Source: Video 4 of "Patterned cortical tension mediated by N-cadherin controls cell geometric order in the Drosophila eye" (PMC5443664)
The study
The authors combine live imaging, laser cutting of cell contacts, genetic mosaics and a mechanical model in the Drosophila pupal retina to ask how adhesion molecules and actomyosin contractility each contribute to cell shapes and cell arrangements. The retina is made of repeating units called ommatidia; each includes four cone cells (anterior, posterior, equatorial, polar) embedded in two primary pigment cells, with other cells shared between neighbouring units.

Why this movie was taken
It is the wild-type reference for ommatidium development, to compare with mosaic retinas lacking N-cadherin in some cells. Single greyscale panel, β-catenin::GFP knock-in, marking adherens junctions and so the cell outlines. Spinning-disc confocal, 100x objective, 25°C; stacks of about 10 planes 1 µm apart, of which those with the apical junctions were used. One frame per 10 min; printed clock is h:min:s after puparium formation, 21:30:00 to 26:10:00. Scale bar 5 µm. The file repeats frames (about 29 distinct). Tissue axes are not marked in the frames.

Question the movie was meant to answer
Do the shapes of the cone cells and the contacts between them change over this period, and if so, how and when?

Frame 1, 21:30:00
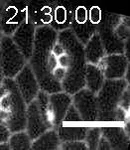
The developing retina is an epithelium whose cells are joined by apical adherens junctions. In each ommatidium, four cone cells, which will secrete the lens, are enclosed by two primary pigment cells, and the interommatidial cells around them are shared between units. β-catenin links cadherins through α-catenin to actin. From other work, E-cadherin is present at all these contacts, whereas N-cadherin is restricted to contacts between cone cells. Adhesion tends to lengthen a contact, while Myosin-II tension shortens it; the balance sets cell shape and which cells touch. This wild-type movie asks whether that balance shifts the cone cell arrangement.

At 21:30, the primary pigment cells of the central ommatidium already surround the cone cells and meet along a junction at each end of the group. The cone cells are still apically small, and β-catenin is far denser at their mutual contacts than at pigment cell borders, consistent with N-cadherin adding to E-cadherin there. The two flanking cone cells, probably anterior and posterior, share a short central junction that separates the presumed polar and equatorial cells. The surrounding interommatidial cells are broad and irregular, so the lattice looks unrefined. A tangle of junctions beside the unit may be small, crowded or rearranging cells, but its identity is unclear.

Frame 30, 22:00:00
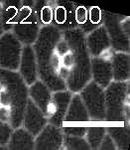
The cone cells keep their starting arrangement while the cells between ommatidia remodel. The two flanking cone cells still share the central junction. Its length varies from frame to frame without steadily shrinking, so there is no sign yet of a neighbour exchange, and β-catenin stays concentrated at cone–cone contacts. Adhesion and contractile tension are therefore probably near balance there for now.

Next to one primary pigment cell, an interommatidial cell slides along its flank. The junction with the next cell in the row moves steadily toward one end of the ommatidium and widens from almost a point to a short edge. Differential adhesion and Myosin-II tension probably drive this sorting, though wider tissue strain could contribute.

The tangle described earlier is now a compact cluster, after briefly forming a ring. Together with the similar bright spot at another corner of the unit, it is probably a bristle group, whose small apices would crowd junctions together; without a lineage marker this remains a guess.

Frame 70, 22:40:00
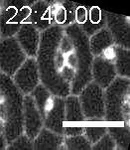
The cone cells hold their arrangement while the interommatidial cells continue to exchange contacts around the ommatidium. The flanking cone cells keep their central junction, which tilts and fluctuates without net shortening, and β-catenin stays enriched at cone–cone contacts. The cone group looks slightly longer along the polar–equatorial axis, but focus changes could contribute.

At one end of the unit, an interommatidial cell that met the pigment cells almost at a point broadens to an edge of about 1 µm. The pigment–pigment junction now ends on this cell, so it touches both pigment cells. Preferential adhesion to pigment cells may drive this gain, with tension and crowding possibly helping.

Along one flank, the junction between two interommatidial cells slides toward mid-flank. It shrinks nearly to a point by 22:30, then reopens slightly without an exchange, suggesting that adhesion and tension nearly balance there.

The presumed bristle groups loosen and compact repeatedly, with no clear trend.

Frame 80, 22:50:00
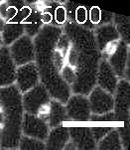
The flanking cone cells begin to lose the contact they share. Their central junction, 0.5–0.7 µm long until now, is down to roughly 0.3 µm and tilted, so the β-catenin-rich contacts look skewed: one is long and steep, while its partner across the same end cone cell is shorter and kinked. The two cells still appear to meet, so this is a shortening rather than a neighbour exchange. Contraction, loss of adhesion or uneven pull from the pigment cells could cause it, and tissue tilt or focus could exaggerate the skew.

The ommatidium widens by roughly a fifth as its pigment cells broaden. The interommatidial cell touching both of them at one end lengthens its pigment cell contact to about 1.7 µm, continuing its earlier gain. Along one flank, the junction that had nearly closed lengthens to about 1.6 µm, so that near-exchange has reversed. On the other flank, an interommatidial cell narrows and tapers toward a presumed bristle group, which opens into a ring close to the pigment cell. So many changes within ten minutes suggest shared tissue strain as well as local junction remodelling.

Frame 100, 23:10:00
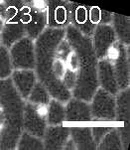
The cone cells reach a four-way junction. The contact between the flanking cells, already shortened at 22:50, is gone or below about 0.2 µm by 23:00 and 23:10, and all four cells now meet where the β-catenin-rich contacts cross in an X. This is the midpoint of a neighbour exchange; no contact between the end cells has formed yet. In other work, cone cells pass through such a four-way stage as anterior–posterior contact gives way to polar–equatorial contact (PMC8180261). The flanking cells also have clearer, rounder apices by 23:10. A separate β-catenin spot lies in one end cone cell.

The interommatidial cells change too. Along one flank, the cell beside a bristle group shrinks to roughly half its apical area, and its edge with the cell on its far side, probably a neighbouring ommatidium's pigment cell, shortens from well over 1 µm almost to a point. It keeps its primary pigment cell contact, so it is probably being squeezed or contracting selectively. On the other flank, the tapered cell becomes blunt again.

The presumed bristle groups compact together into spots, partly perhaps through a focus change.

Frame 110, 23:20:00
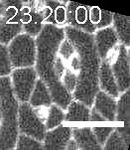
The interommatidial cells appear to complete a neighbour exchange while the cone cells stay at their four-way junction. The small cell beside the bristle group, whose edge with the presumed neighbouring pigment cell had shrunk almost to a point, now seems to have lost that contact. In its place, the next interommatidial cell along the flank has gained about 1 µm of contact with the cell beyond the bristle group, broadening its tapered end. The small cell still adjoins the central ommatidium's pigment cell, with a slightly longer contact. This fits Myosin-II tension closing one edge and adhesion extending the next, though neither is measured here; earlier reversals mean the exchange may not last.

The cone contacts remain an X without a clear stem: any contact left between the flanking cells is no more than about 0.2 µm, though the dense β-catenin signal merges at the centre. The cone group is now about 4.3 µm long, against 2.7 µm at 21:30, so the end cells have lengthened as the central contact disappeared. Junctions brighten throughout the field, so this is probably focus or display scaling rather than β-catenin recruitment. The presumed bristle groups loosen again.

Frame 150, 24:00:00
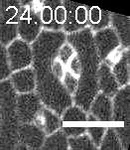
The interommatidial cells reverse the neighbour exchange reported at 23:20, so it was an excursion rather than a completed sorting step. The small cell beside the bristle group stays compact until 23:40, then by 23:50 expands and regains contact with the cell on its far side. The interommatidial cell above it loses its lower extension and becomes a short block, meeting the expanded cell along a broad edge. By 24:00 the far border is too faint to trace, so I can't judge whether the regained contact is stable. The two cells are probably trading apical area as tension shifts along their junctions, though wider tissue strain could contribute.

The cone cells stay in their four-way junction. From 23:30 to 24:00 the four β-catenin-rich contacts meet within about 0.2 µm of one another, with no measurable stem between the flanking cells; the narrow angle of the X makes its node look slightly drawn out. The vertex has now lasted about an hour, neither reopening the old contact nor opening a new one, whereas outer contacts close and reopen within 10–30 minutes. The cone junction therefore seems nearly balanced between the two arrangements, and the cone group holds its length while widening slightly.

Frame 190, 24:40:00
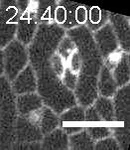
The cone cells remain in their four-way junction while an interommatidial cell gains a place against the ommatidium. Near one end, this cell touches a primary pigment cell almost at a point at 24:00, then widens to 0.8–0.9 µm by 24:20 and keeps the edge to 24:40. The adjoining cell that touched both pigment cells gives up about half of its contact with that pigment cell. Stronger adhesion to pigment cells could favour such insertion, with junctional tension helping; neither is measured here.

On the opposite flank, the cell beside the bristle group has a traceable far border again at 24:30 and 24:40, supporting the reversed exchange.

The four cone contacts still meet within about 0.2 µm, with no stem between the flanking cells; the thick centre at 24:40 is probably neighbouring contacts merging at this resolution. A β-catenin spot appears inside one end cone cell at 24:30 and lies nearer a cone–cone contact at 24:40. It may be internalised or detached junctional material, but a focus effect is possible. Other work finds that cone cells need endocytosis to complete this exchange (PMC8180261), which makes internalisation plausible.

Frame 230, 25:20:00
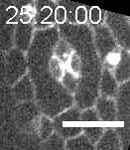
The cone cells may be starting to leave their four-way junction toward the new arrangement. No stem joins the flanking cells at 24:50, and at 24:50, 25:00 and 25:20 the β-catenin-rich contacts fit slightly better with a crosswise edge of about 0.2–0.3 µm between the two end cone cells than with a single vertex. That length is near the resolution limit and the centre is blurred at 25:10, so a polar–equatorial contact is only suggested. The flanking cells bulge further apart, making a wider, squatter X.

The primary pigment cells extend outward at one end of the ommatidium. Their shared junction grows to about 1 µm, clearest at 25:10 and 25:20, and the inward notch they formed there is lost, though the clock hides part of this border. At the other end, the interommatidial cell that inserted against a pigment cell nearly loses that place: its edge shrinks almost to a point at 24:50, then reopens to about 1 µm by 25:10 and 25:20.

The β-catenin spot in one end cone cell persists to 25:20, drifting toward and away from a cone–cone contact. That makes noise unlikely and favours a lasting junctional structure or fragment.

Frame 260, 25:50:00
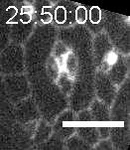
The cone cells remain poised between a four-way junction and a very short polar–equatorial contact. At 25:30 and 25:40 their β-catenin-rich arms again fit best with a crosswise edge of about 0.3 µm, though the centre blurs at 25:40. At 25:50 the two arms bordering one end cone cell run steeply and close together into a compact node, which can look like a stem between the flanking cells; a darker gap still separates the arms, so the old contact has probably not returned. The slow, hesitant change suggests that no strong force drives the junction quickly through, though β-catenin reports no force. Rapid flicker within the blur remains possible.

The β-catenin spot in one end cone cell stays distinct at 25:30, then can no longer be separated from the adjacent cone–cone contact. It may have merged with that junction, but a focus change could hide it.

At the other end, the interommatidial cell that recovered its place holds an edge of about 1.2 µm with the pigment cell, after its near loss at 24:50. Along the flanks, pigment cell borders fade too much to judge further exchanges.

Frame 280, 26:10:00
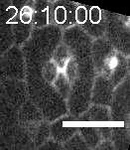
The cone cells appear to open their new contact. At 26:00 their β-catenin-rich arms meet in a compact node with no stem between the flanking cells. By 26:10 the centre is clearly wider across the ommatidium than along it, as a short edge of roughly 0.2–0.5 µm between the two end cone cells. The presumed polar and equatorial cells therefore now probably touch, separating the presumed anterior and posterior cells. This completes the topology change that began when the old contact closed at about 23:00.

The direction fits: in other work, anterior–posterior contact is replaced by polar–equatorial contact over about 10 hours (PMC8180261). That study found Myosin-II only about 10% enriched at the shrinking contact and the exchange depending mainly on adhesion and endocytosis, so strong junctional contraction need not be assumed here; neither force nor trafficking is measured. Dense β-catenin at the new edge suggests adherens junctions assemble there as it forms. The edge is clearest in one frame, so its stability remains untested.

The primary pigment cells still enclose the group, although the notch where they meet at one end returns.

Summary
Four cone cells slowly exchange neighbours while their apices expand inside two primary pigment cells; β-catenin::GFP shows their contacts but not the forces. From 21:30 to 22:40 the presumed anterior and posterior cells share a central contact of 0.5–0.7 µm. It shortens to about 0.3 µm at 22:50 and is lost by about 23:00, leaving all four cells at a four-way junction. That junction persists for about two hours. From about 25:00 the contacts hint at a crosswise edge of 0.2–0.3 µm, and at 26:10 a short β-catenin-rich edge, probably polar–equatorial, is clearest.

The cone group grows from roughly 1.5 by 2.7 µm to about 2.5 by 4.3 µm, measured between its borders. Interommatidial cells meanwhile slide and exchange contacts: one exchange appears at 23:20 and reverses by 23:50, while a cell that inserts against a pigment cell by 24:20 nearly loses its place at 24:50, then regains it and holds it to 25:50.

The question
Yes: both shapes and contacts change, though the final contact is not shown to last. The cone group lengthens mainly by 23:20, as the anterior–posterior contact disappears, and then mostly widens as the flanking cells broaden. The old contact closes quickly, within about 20 minutes (22:40 to 23:00), but the new one opens slowly after a long four-way stage. The same order, with lengthening first and widening later, is reported for cone cells in other work, where the whole exchange takes about 10 hours (PMC8180261). Only one ommatidium is followed, cell names are inferred without marked axes, late frames are blurred, and edges below about 0.2 µm cannot be told from a vertex. Without mutant cells or force measurements, the movie cannot say how the exchange is driven.

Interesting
1. The cone group enlarges faster than its ommatidium: its apical extent rises roughly 2.5-fold, the unit's area about 1.8-fold. Cone cells may expand actively, or pigment cells may yield. I am fairly confident of the growth, less of its size because flanking borders are faint and focus varies. Segmenting apical and basal areas in many ommatidia, with laser cuts to pigment borders, would test it.

2. The cone four-way junction lasts about two hours, whereas interommatidial contacts close and reopen within tens of minutes. Cone adhesion may leave the two arrangements nearly balanced, or weak Myosin-II tension may give little drive; published work favours adhesion and endocytosis over Myosin-II (PMC8180261). I am fairly confident of the contrast, less of its cause. Faster imaging with Myosin-II and N-cadherin markers, in wild-type and N-cadherin mutant cone cells, would compare vertex lifetimes.

3. A β-catenin spot sits in one end cone cell from 24:30 to 25:30, then perhaps merges with a junction; a similar spot is there at 23:00–23:10. Comparable E-cadherin spots lie inside end cone cells in the paper's N-cadherin mosaic movie, which favours junctional material over noise. It could be internalised, or an apical fragment. Its persistence is fairly convincing, its identity very uncertain. Finer z-sampling with cadherin and endosome markers would distinguish these.

